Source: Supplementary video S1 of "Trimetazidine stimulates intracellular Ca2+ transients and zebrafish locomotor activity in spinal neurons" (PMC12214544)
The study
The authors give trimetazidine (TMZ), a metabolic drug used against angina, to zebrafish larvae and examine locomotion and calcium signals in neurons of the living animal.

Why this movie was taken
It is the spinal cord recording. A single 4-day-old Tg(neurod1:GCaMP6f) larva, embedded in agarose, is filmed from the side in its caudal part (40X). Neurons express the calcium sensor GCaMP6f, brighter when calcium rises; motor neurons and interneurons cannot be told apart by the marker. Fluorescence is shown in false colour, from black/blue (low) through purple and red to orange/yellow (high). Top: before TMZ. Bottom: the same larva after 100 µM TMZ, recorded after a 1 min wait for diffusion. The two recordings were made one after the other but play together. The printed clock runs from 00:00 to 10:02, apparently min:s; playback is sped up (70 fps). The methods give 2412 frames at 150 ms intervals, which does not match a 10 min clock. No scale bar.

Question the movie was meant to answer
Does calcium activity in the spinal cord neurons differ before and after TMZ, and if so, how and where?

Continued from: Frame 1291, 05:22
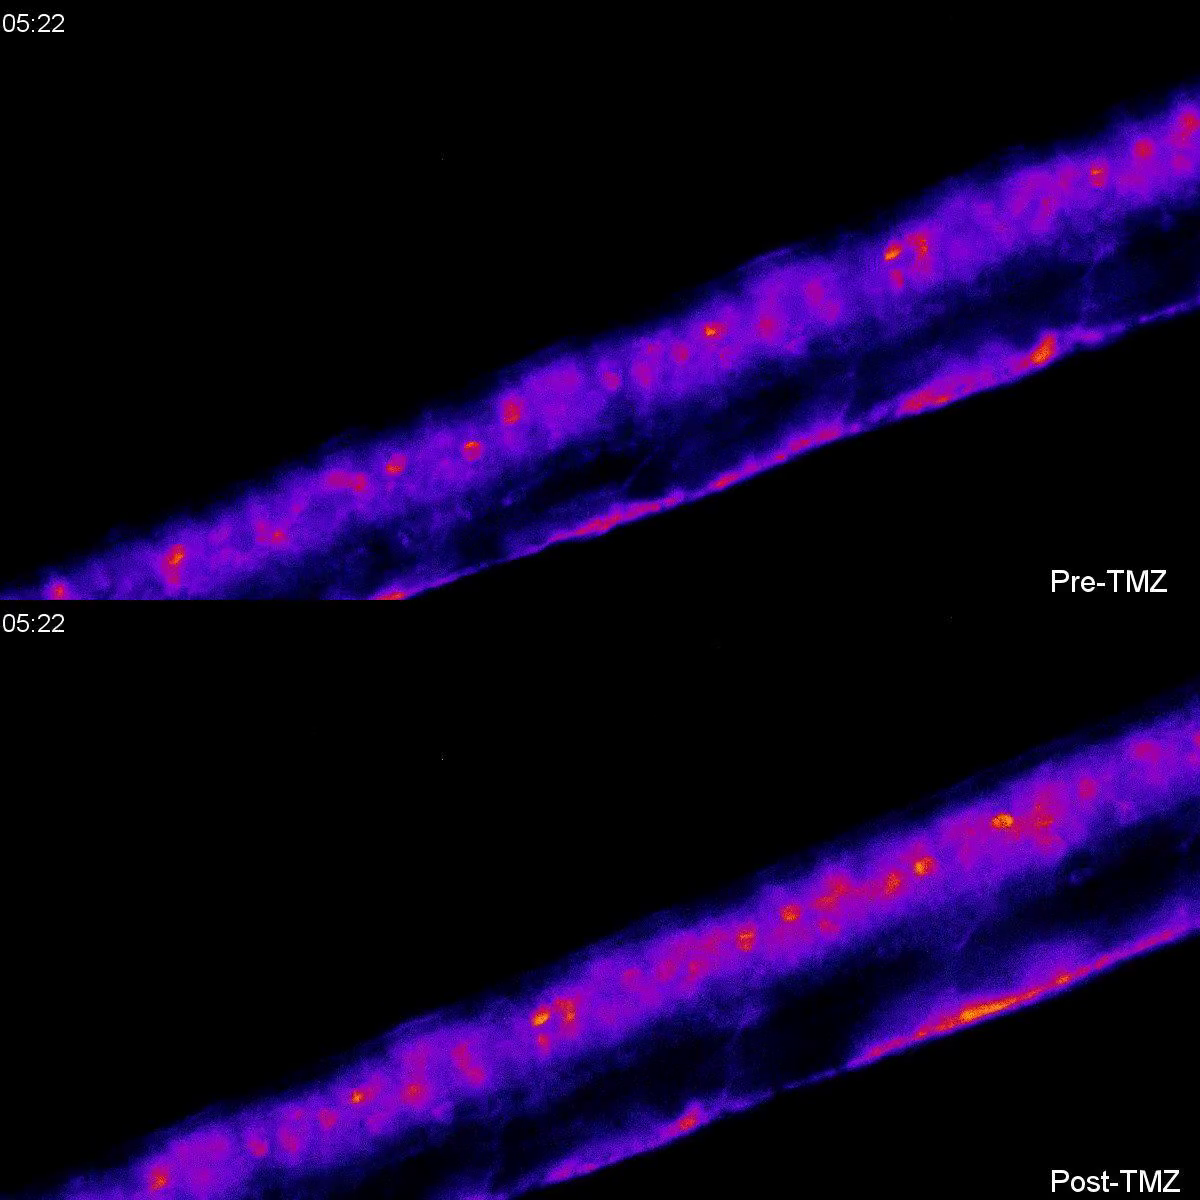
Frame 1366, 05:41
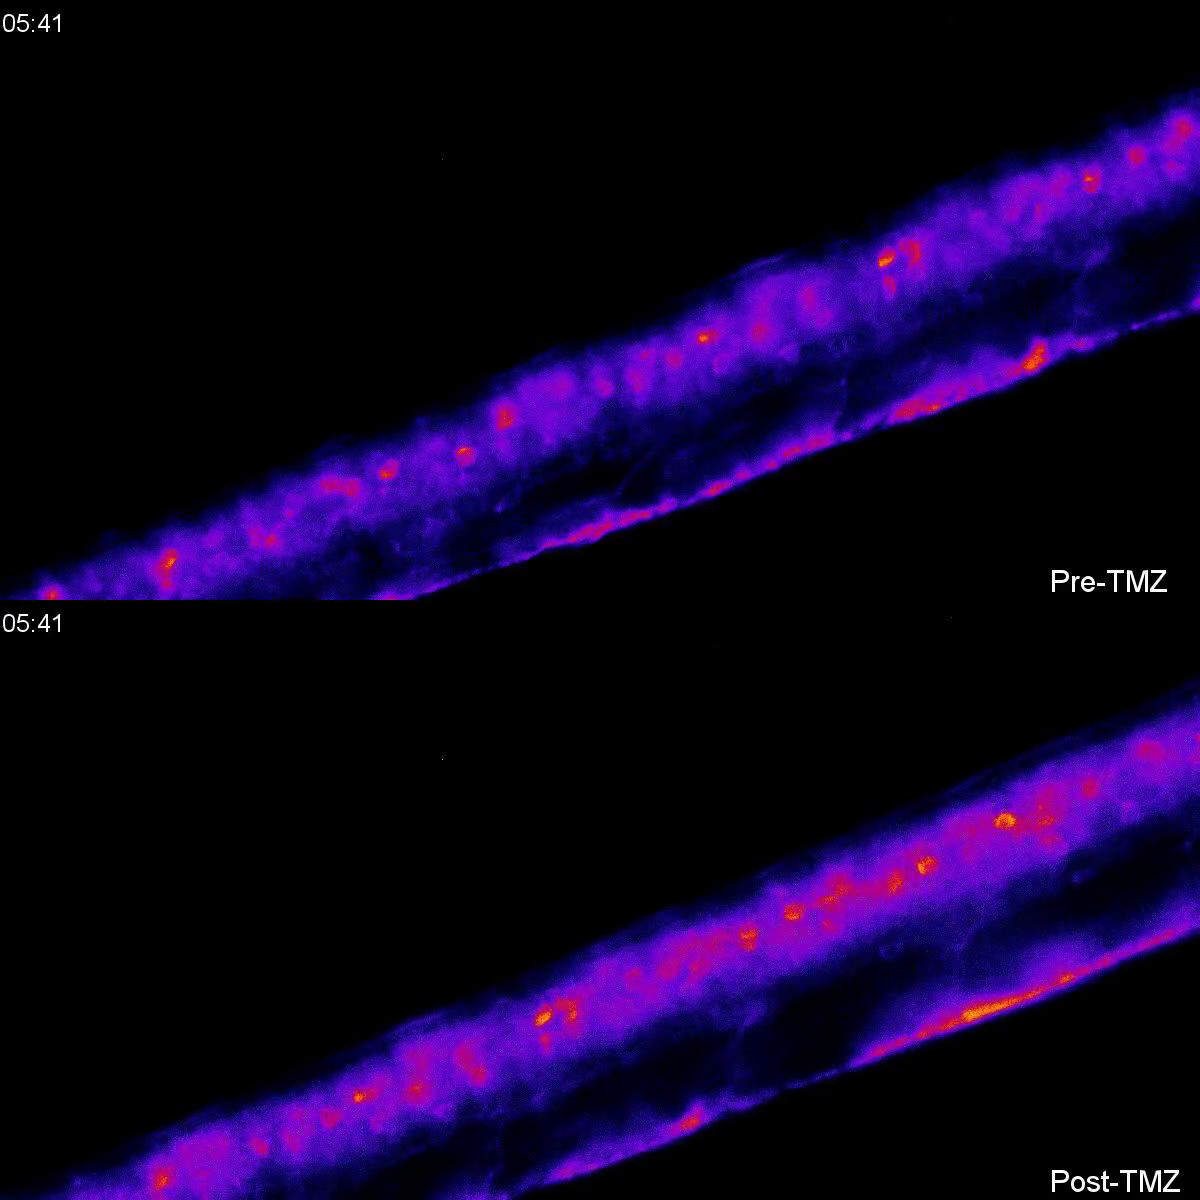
After TMZ, the spinal circuits continue their train of bursts, now every 2 to 4 s. Calcium rises along the whole visible cord at 5:26, 5:28, 5:32 and 5:35, by 8 to 19%, and returns near the plateau between events with the ventral margin steady. From about 5:38 the signal climbs again and is still about 10% above rest at 5:40 and 5:41, in the diffuse signal around the somata as well as in the cells. This looks less like one short burst than like firing that is not switching off, so drive to the network is probably building.

Before TMZ, calcium from the 5:22 burst clears within a few seconds and the body settles slowly back along its axis, neurons and margin moving together. Fast calcium clearance with slower recoil is what followed the earlier untreated bursts. The cord is then quiet and the trio holds its resting signal.

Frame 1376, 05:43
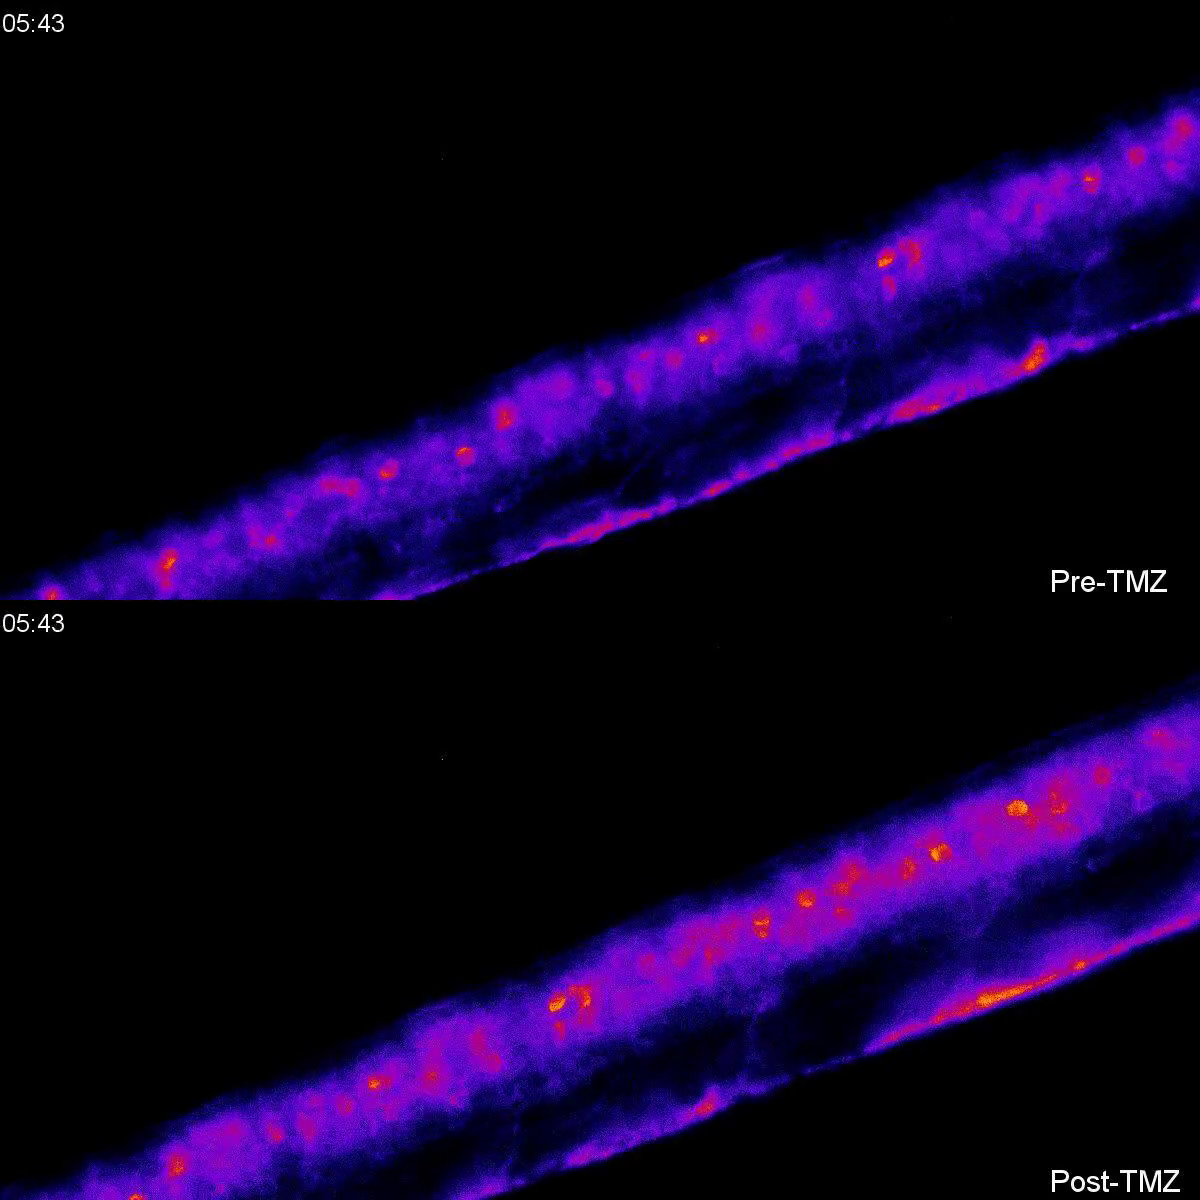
The post-TMZ spinal circuits fire in a powerful cord-wide burst at 5:42, on top of the activity already raised at 5:40 and 5:41. Somata and neuropil merge into one bright band along the whole visible cord. The ventral margin is displaced, blurred and dimmer, and individual cells are no longer resolved, so the trunk was probably bending or rolling in a vigorous movement, unlike the small shifts of the preceding train. Blur alone would spread and weaken the cord's signal, so the rise points to massed calcium entry, though movement makes its size unreliable.

By 5:43, little more than a second later, most of the rise is gone but the cord is still about 10% above the level between earlier bursts, and the body rests displaced along its axis by more than half a cell diameter. Several somata, including one of the trio, look brighter than at rest, probably with calcium still to be cleared, though a small focus change could add.

Before TMZ, the cord stays quiet and still.

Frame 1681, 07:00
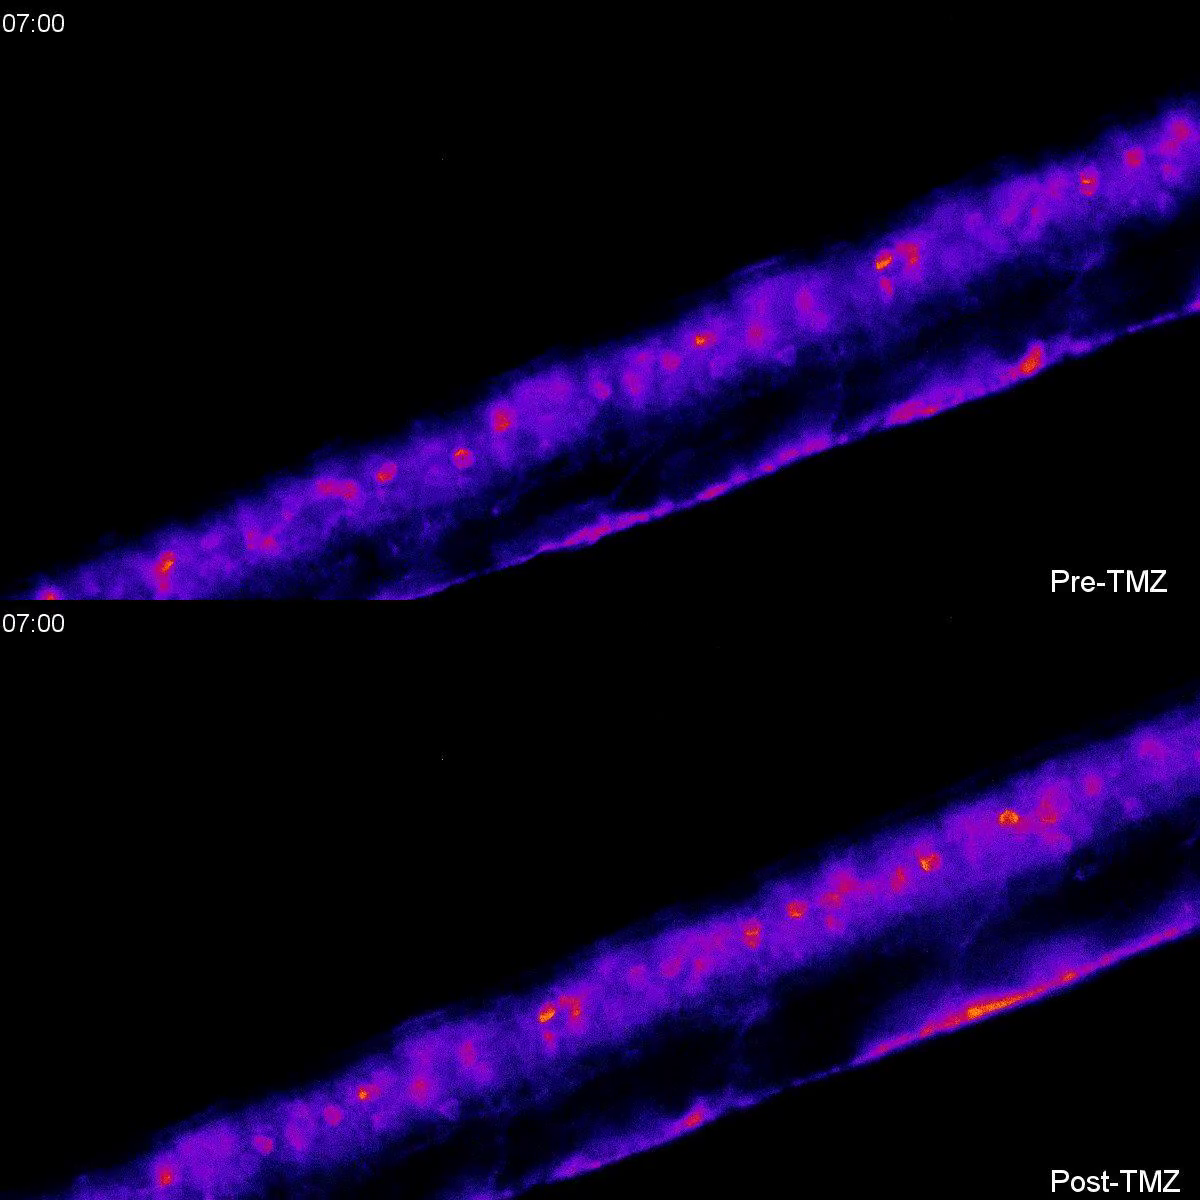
The post-TMZ spinal circuits fall silent. After five and a half minutes of frequent bursts, none follows between 5:43 and 7:00. Calcium drops within a few seconds and then keeps sinking slowly, in somata and neuropil along the whole visible cord, while the body eases back along its axis. The strong 5:42 burst ended the train abruptly, so the network may have entered a refractory state, as after strenuous swimming, or the drive that sustained the bursts may have stopped.

The resting difference from the untreated cord shrinks at the same time: matched neurons, including the trio, were still slightly brighter at 5:37 and are nearly equal by 6:00. Part of the raised baseline was therefore probably calcium kept up by frequent firing. The slip at 5:42 also changed focus, since the brightest soma has become a rim around a darker centre and the ring-shaped cell below the cord is distinct again, and slow bleaching adds to the decline.

Before TMZ, the cord stays quiet.

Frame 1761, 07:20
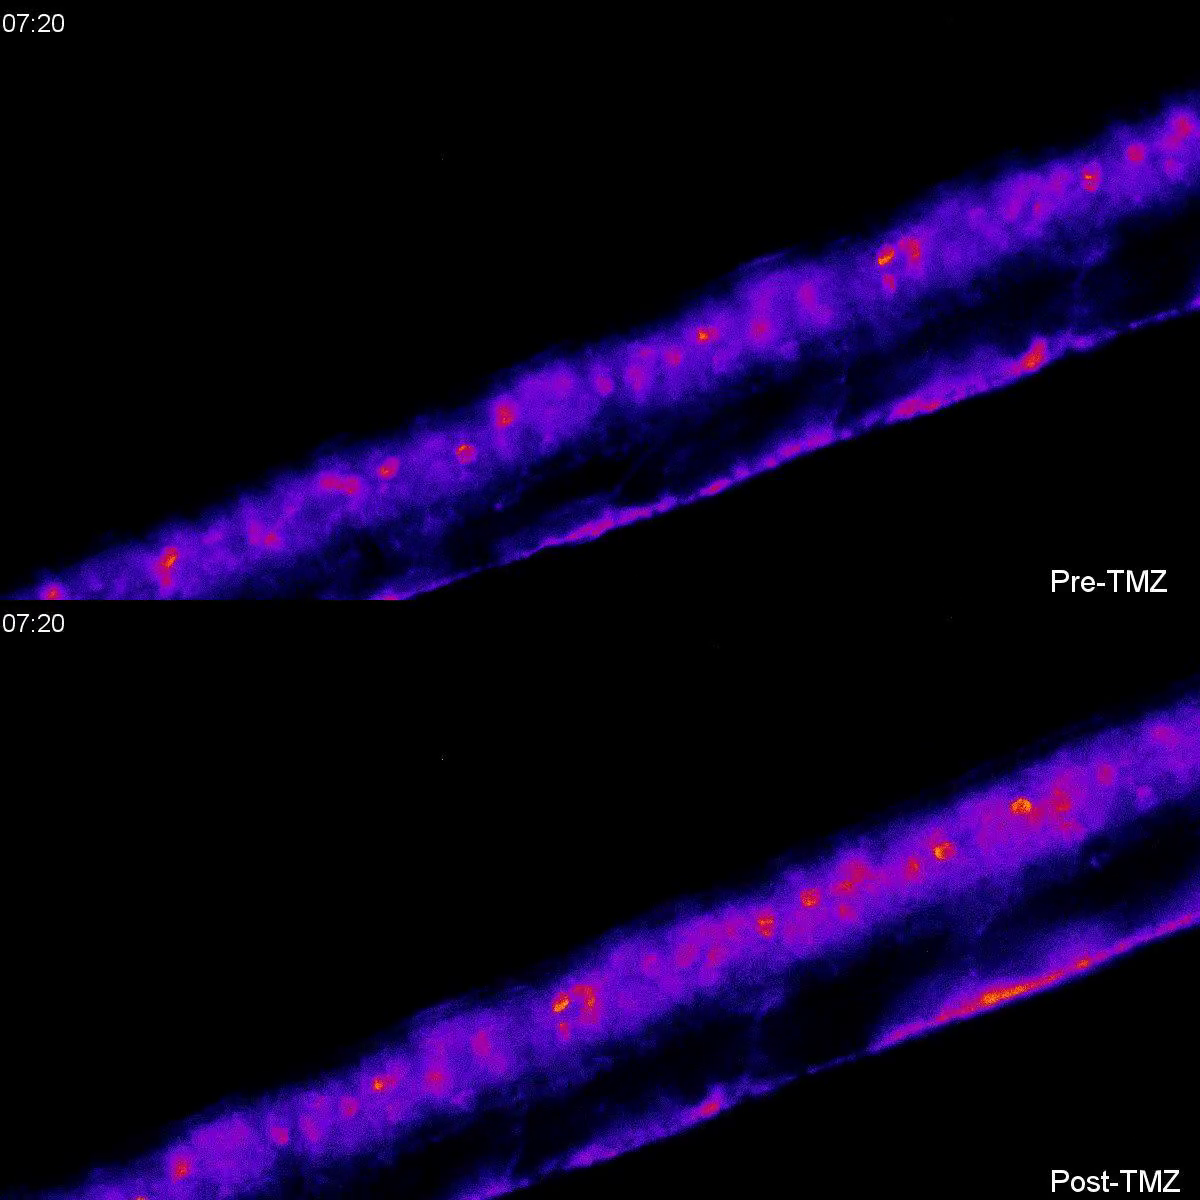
Both spinal cords fire a motor burst in this interval. Before TMZ, calcium rises by about a fifth along the whole visible cord at 7:11, strongest toward the probable rostral end, while the body slips along its axis by nearly a cell diameter and the ventral margin does not brighten. The signal is close to rest by 7:12 and the body recoils more slowly. This is the untreated cord's usual pattern of a rare burst with strong movement.

After TMZ, the quiet spell ends at 7:18, more than 90 s after the last burst. The cord becomes one bright, blurred band and the margin is displaced and dim, so the trunk was probably bending or rolling vigorously, as at 5:42. By 7:20 cells are resolved again, the trunk has slipped along its axis, and somata and neuropil are still modestly brighter, the tail of that burst. The brightest soma looks more filled again and the ring-shaped cell below the cord has faded, so some refocusing came with the movement.

The treated cord now resembles the untreated one: sparse, forceful bursts instead of a rapid train.

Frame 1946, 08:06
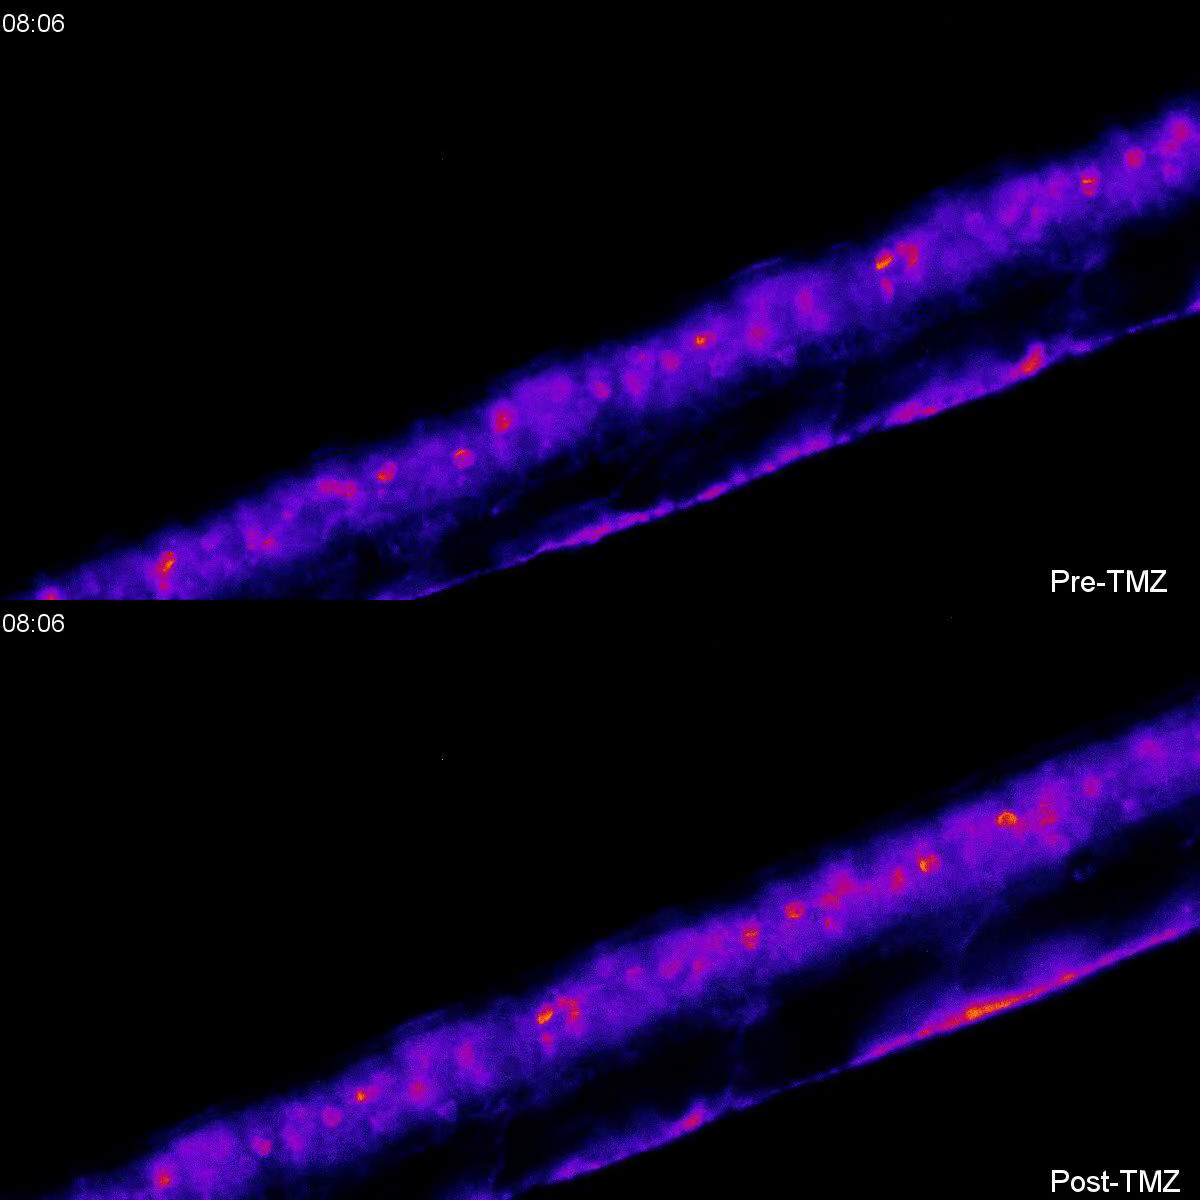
The post-TMZ spinal circuits return to rest and stay there. Calcium in somata and neuropil drops along the visible cord by 7:27 and then remains low to 8:06, with no burst. The body slides back along its axis, mostly by 7:27, then creeps slightly further. Fast calcium clearance with slower elastic recoil is the expected aftermath of the vigorous movement at 7:18. The brightest soma has again become a rim around a darker centre, so some refocusing accompanied the return.

Before TMZ, the cord also stays quiet, drifting slightly with its resting pattern unchanged.

With both cords at rest, matched neurons, including the trio, now differ by only a few per cent, so the early post-TMZ plateau has gone, through lower resting calcium once the train stopped, bleaching, focus or a mixture. The two brightest post-TMZ somata lie in cord outside the pre-TMZ view and have no matched partner, so they cannot support a drug effect. The train of frequent bursts is the better evidence that activity differed.

